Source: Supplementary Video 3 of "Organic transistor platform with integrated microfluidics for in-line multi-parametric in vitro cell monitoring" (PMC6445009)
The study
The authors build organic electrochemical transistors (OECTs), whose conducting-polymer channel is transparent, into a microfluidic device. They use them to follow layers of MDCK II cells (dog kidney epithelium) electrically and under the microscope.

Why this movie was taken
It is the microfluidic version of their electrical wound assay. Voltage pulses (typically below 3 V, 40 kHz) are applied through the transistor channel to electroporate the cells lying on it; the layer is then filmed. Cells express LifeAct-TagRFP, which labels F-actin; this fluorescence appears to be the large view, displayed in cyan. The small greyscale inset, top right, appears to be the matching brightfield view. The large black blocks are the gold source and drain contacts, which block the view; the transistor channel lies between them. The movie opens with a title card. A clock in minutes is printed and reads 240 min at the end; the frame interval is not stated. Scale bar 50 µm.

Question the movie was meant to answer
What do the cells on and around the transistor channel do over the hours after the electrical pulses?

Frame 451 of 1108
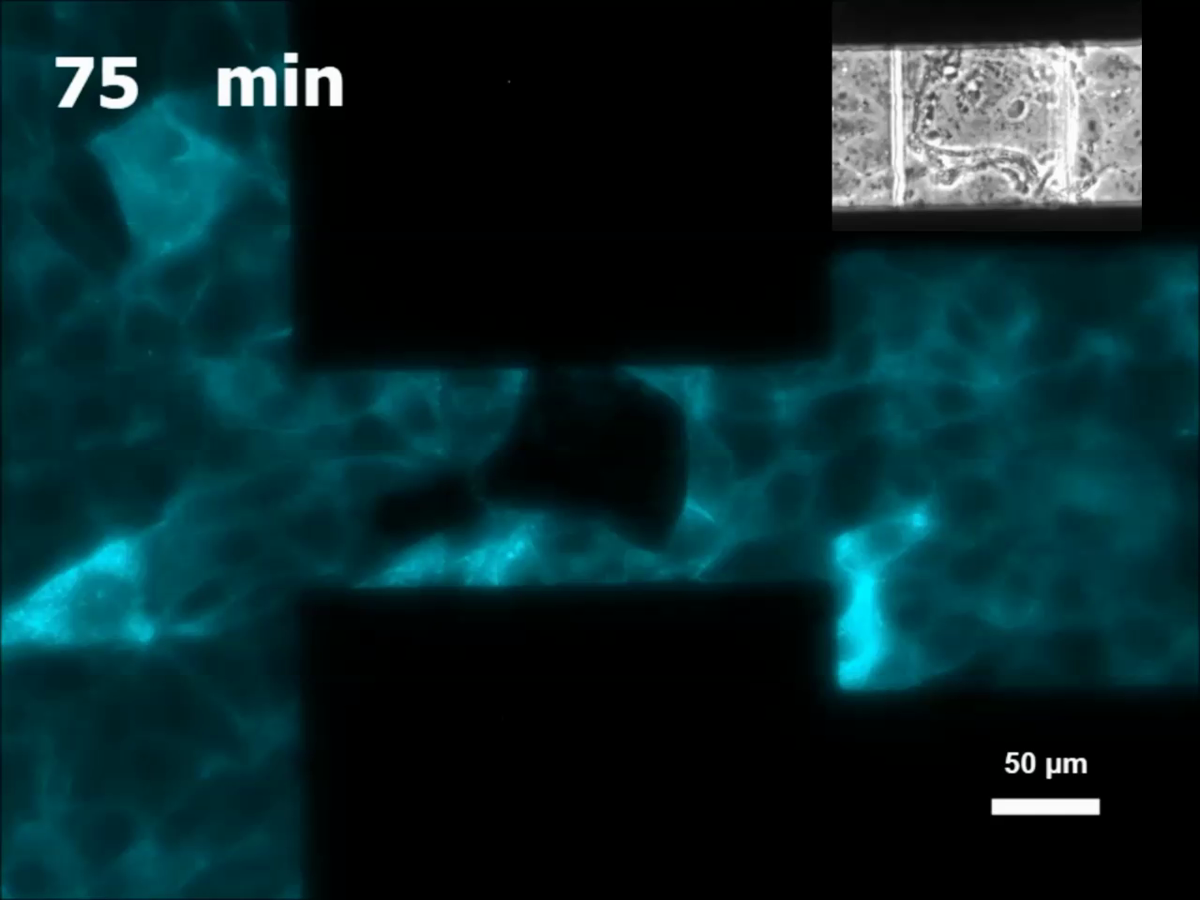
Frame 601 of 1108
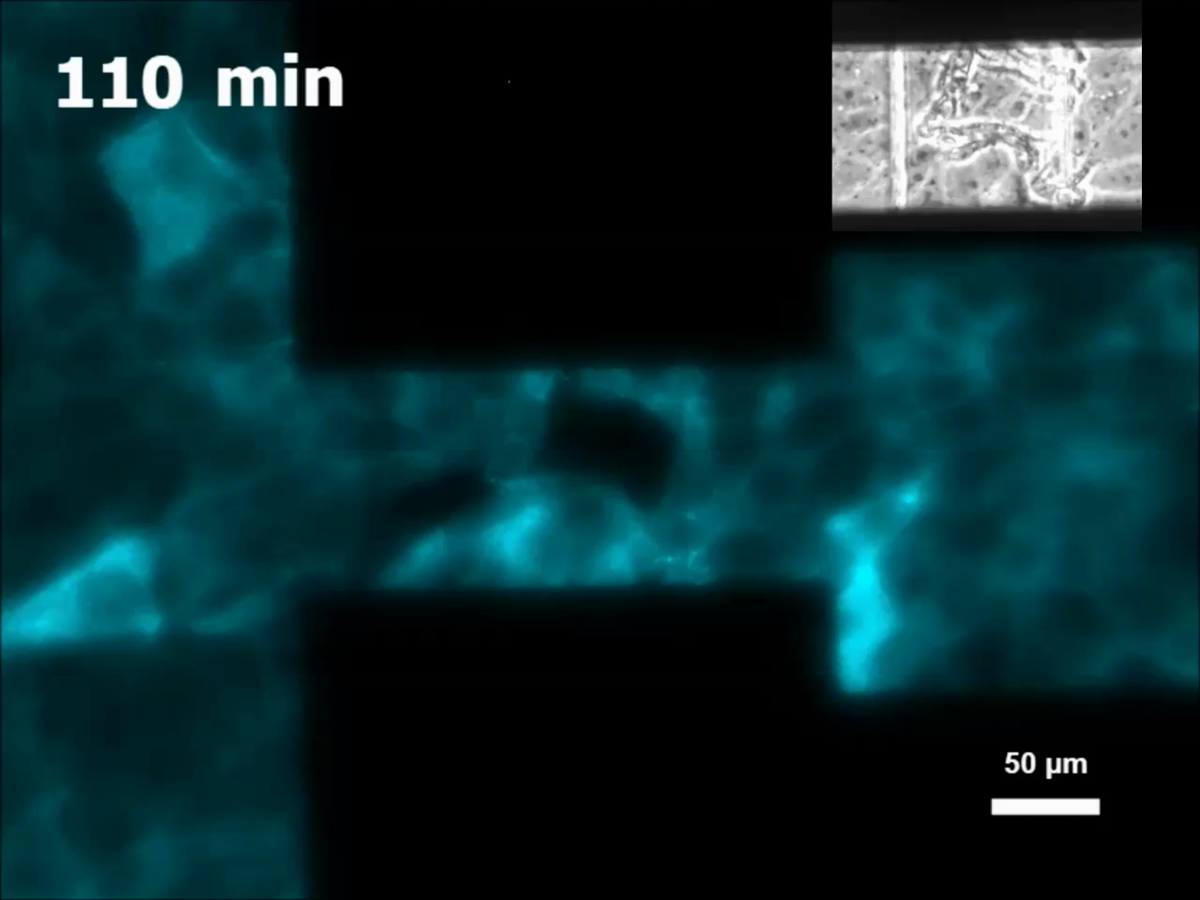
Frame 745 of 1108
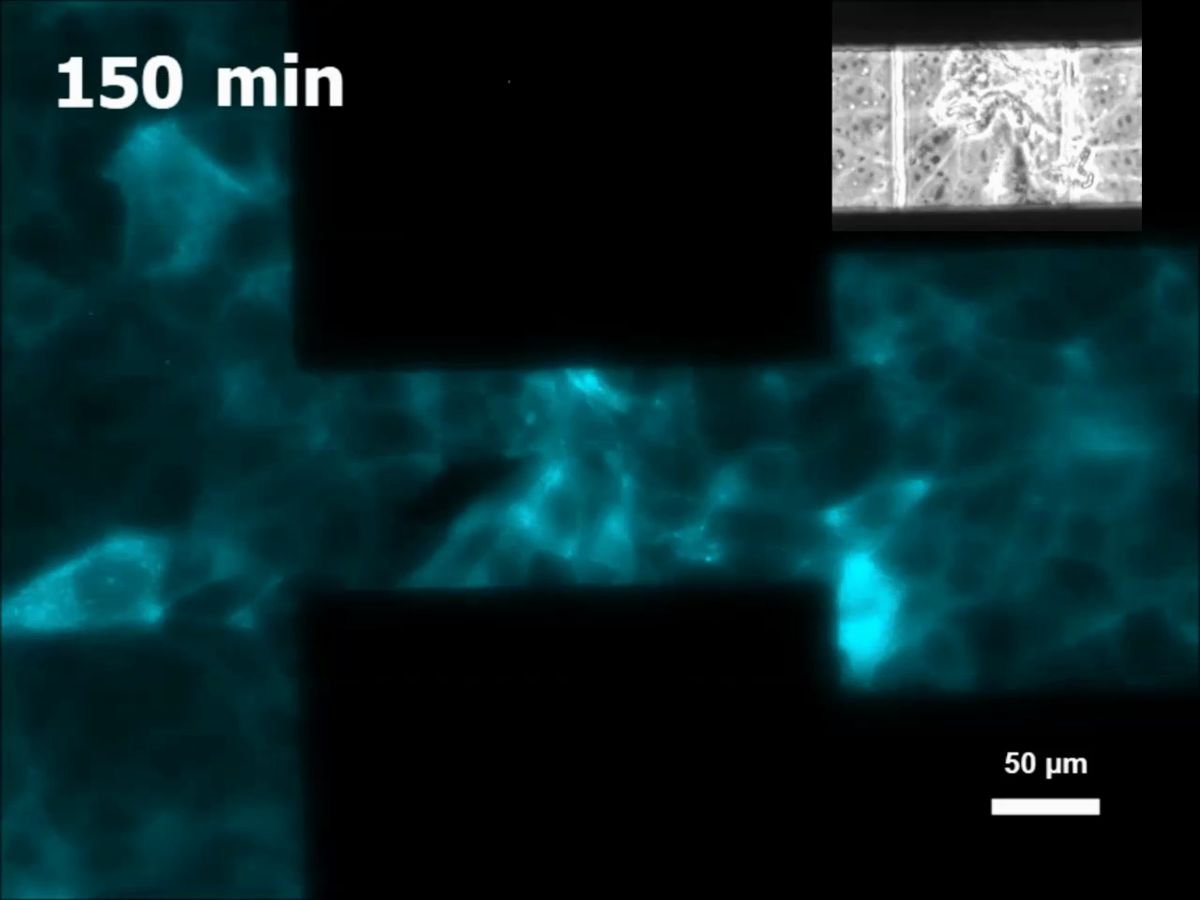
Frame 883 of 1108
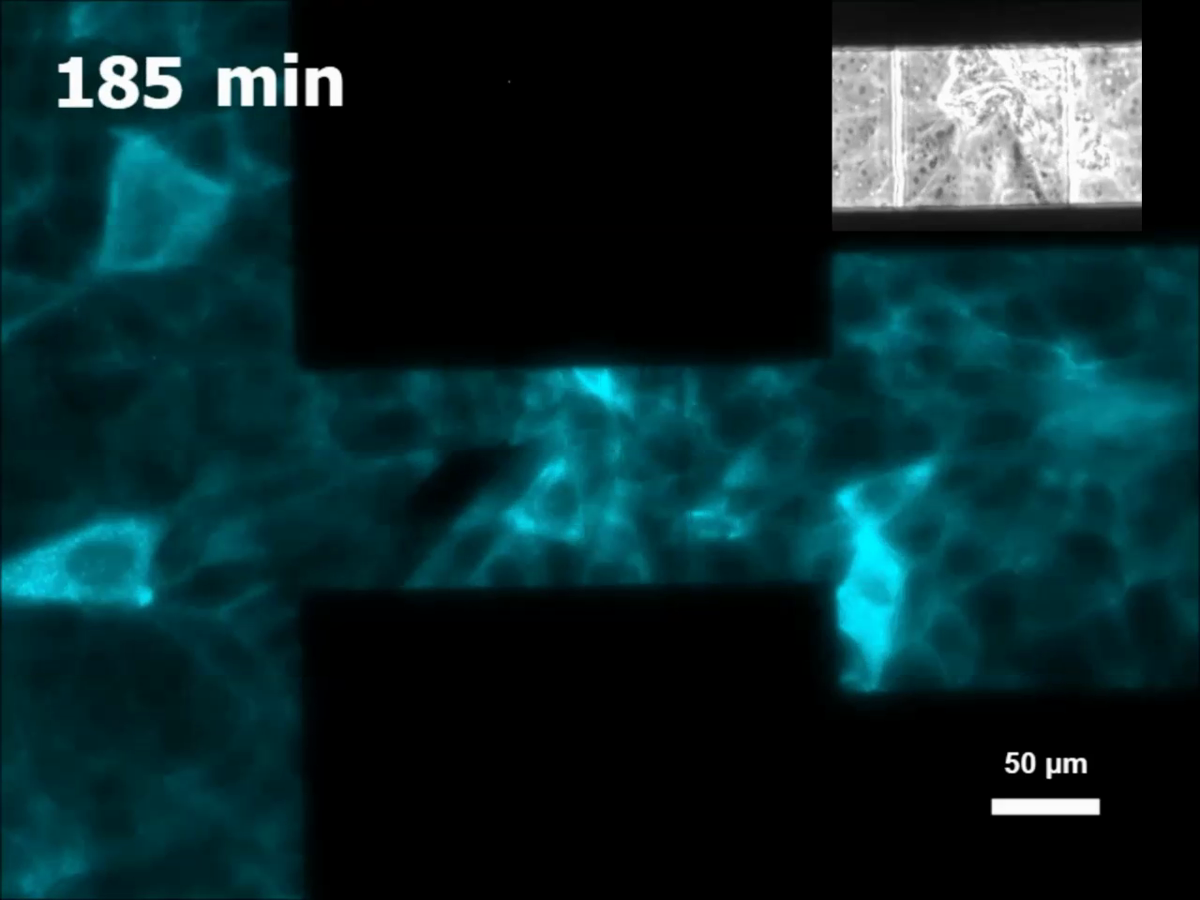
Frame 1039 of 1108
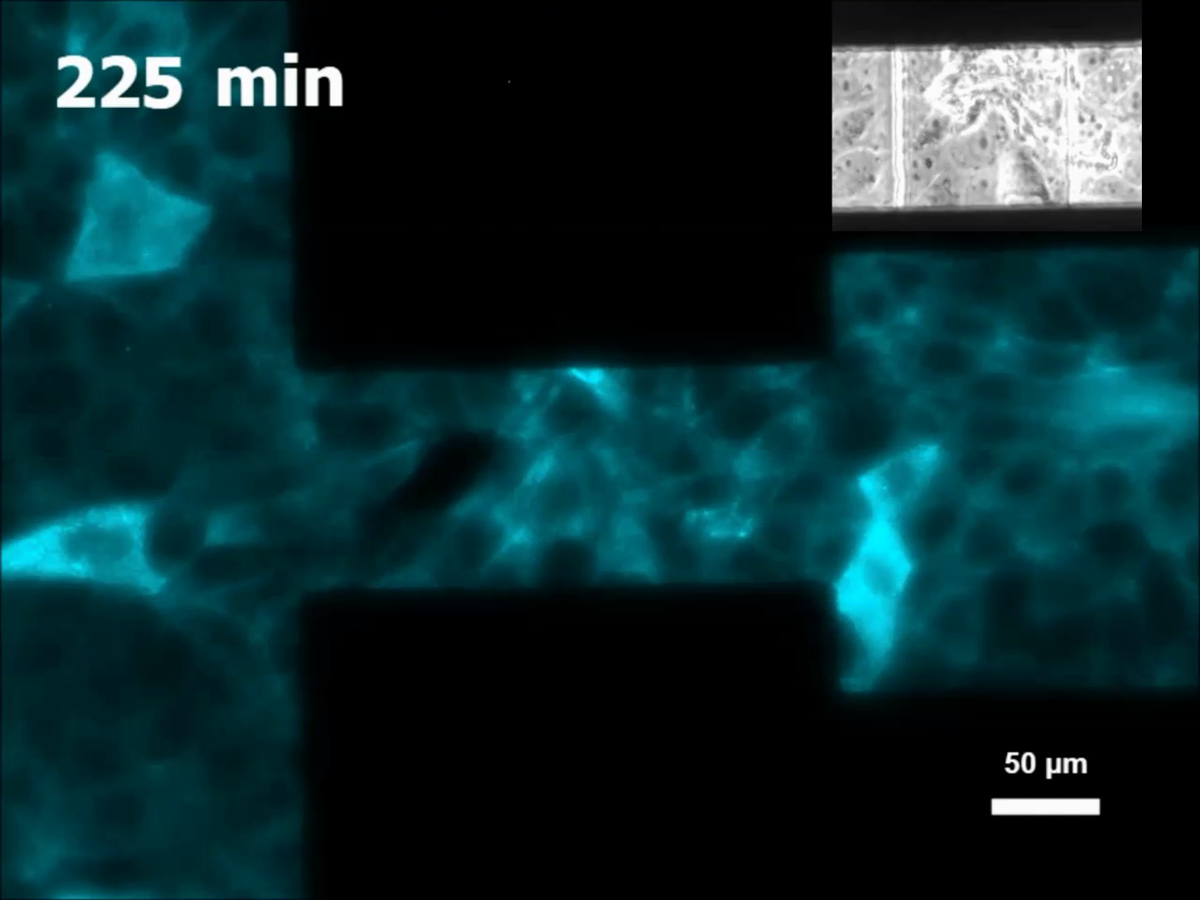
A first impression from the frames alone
Cells behind the wound appear to drift toward it during closure, then back after it is covered. Frames, rough estimate from the contact sheets: this cell shifts about 10 to 15 µm toward the channel side between about 55 and 125 min. It then moves back by about 20 µm between 150 and 240 min. The dark gap also shifts about 8 µm back from the channel late in the movie. The contacts do not shift comparably, so stage drift is unlikely. Inference: the sheet is drawn forward while the wound is open, then relaxes elastically or is pulled by distant neighbours once the opposing fronts meet. A reversal timed to contact would show tissue-scale tension that the front alone does not reveal.

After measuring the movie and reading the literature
Healing cell layer flows back around wound closure
In one of two movies of a closing electrical wound, kidney cells in five of six measured regions flowed toward the wound and then, around the time it sealed, flowed back 8 to 20 micrometres, while in the other movie they essentially stopped.

The limits first. The backward flow appears in one of two movies of a closing wound. Force and cell density were not measured, no unwounded field was filmed alongside, and the replicate speaks against a general rule. What follows describes one movie.

Within it, the first reader's observation is real. The bright cell moves about 12 µm toward the channel from 55 to 145 min and 28 µm away by 240 min, while the gold edge moves less than 2 µm. The dark gap retreats about 7.5 µm. The other two bright cells also change direction, but weakly or with poor segmentation.

The motion belongs to the tissue. Window matching, which recovered an imposed shift, shows inward then outward horizontal flow in five of six regions: left middle from +15 to -11 µm/h, right strand from -15 to +14. Opposite reversals on the two flanks exclude stage drift. Net retreat is 8 to 20 µm, more than the earlier advance in only two of five regions. The lower left pad does not reverse horizontally, and the right pad's larger, vertical drift never reverses.

Timing is loose. The main hole fills at 130-140 min, but regions turn from 107 to 172 min, and fronts had met along the lower contact by about an hour. Focus jumps at 135 and 160 min sit near the left-flank turns, although the right side turns earlier.

Elastic recoil fits poorly: the return is fastest 40-65 min after closure and the bright cell overshoots. Loss of edge-driven pull followed by outward active or pressure-driven flow fits better but is inferred. A spontaneous velocity wave, or flow beyond the field, remains possible.

In Video 2 strong inward flow (up to 57 µm) ends after closure, in the right pad only by about 240 min, with net later motion of -0.8 to +3.3 µm and no comparable reversal in any of four regions. The cytochalasin movie neither closes nor migrates, so it cannot isolate closure as trigger.

The source paper, in the text, Figure 4 and supplement read, reports fronts and resistance but no backward motion. PMC9276766, opened, already reports velocity reversal soon after collision of MDCK sheets; PMC5990758 describes backward-travelling waves. Only the setting is new: a small wound inside a confluent layer.

Verdict: observation confirmed, mechanism partly supported, a new case of a known kind.

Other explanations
Hours-long velocity wave or oscillation, closure coincidental (about 25%). For: turns spread over 65 min, slowing starts before closure, lower-left vertical flow turns at about 90-95 min, Video 2 does not reverse, and PMC5990758 describes such waves. Against: opposite reversals on the two flanks bracket closure. One cycle in one movie cannot decide it; a longer movie or an unwounded field is needed.

Passive elastic recoil (first reader; about 10% as main cause). For: direction reverses near closure. Against: the return peaks at 175-205 min, 40-65 min after closure, and the named cell overshoots its 55-min position by 16 µm. Viscoelastic contribution not excluded; the decisive test (stress or laser cut) cannot be run here.

Local flow beyond the field, or an enlarging rounded dark patch in the lower left pad (about 12%). For: late left-pad flow converges toward the left edge, lower cells rise at up to 16 µm/h, a large arc is visible. Against: does not explain the right flank.

Stage drift or focus artefact (about 3%). For: sharpness jumps at 135 and 160 min. Against: contact edge moves less than 2 µm, flanks move oppositely, the right side turns before 135 min and the return continues long after 160 min.

Shape change of one cell only: rejected; tissue windows and the gap also reverse.

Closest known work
PMC9276766 (Nat Commun 2022; opened, passages read) is nearest. Same: colliding homotypic MDCK monolayers mapped by PIV; cells around the boundary "symmetrically reversed their velocity shortly after collision; convergent motion became divergent". Different: millimetre-scale sheets with free outer edges over days; here a roughly 100 µm electrical wound in a confluent layer. What is left as new is only that setting, in one movie.

PMC5990758 (R Soc Open Sci 2018; opened, passages read). Same: MDCK velocity waves over hours, travelling backward from the front. Different: a migrating front, reversal only in the co-moving frame; it cites separate work on backward waves in colliding monolayers.

PMC4309897 (closure over non-adherent gaps; abstract opening only, a check, not opened): tension on surrounding tissue during closure; no retreat described in the part seen.

PMC13404738 (mouse epicardial gap closure preprint; abstract opening only, a check, not opened): tissue-wide extension-contraction during closure.

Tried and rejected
Dense TV-L1 optical flow gave no output; replaced by window matching. Horizontal contact-edge measures and the first wound-area threshold jumped to other features; only the vertical edge and a restricted hole measure were used. Specks were first considered as fixed markers but move. The first cytochalasin script failed, redone in a check. Single-cell shape change, drift and pure elastic recoil were tested and disfavoured. A clean trigger at contact was not supported: turns spread from 107 to 172 min. Literature searches for confined oscillations and Eph/ephrin boundary waves did not return the primary papers sought. Not run: analysis omitting the 135 and 160 min focus steps; cell density.

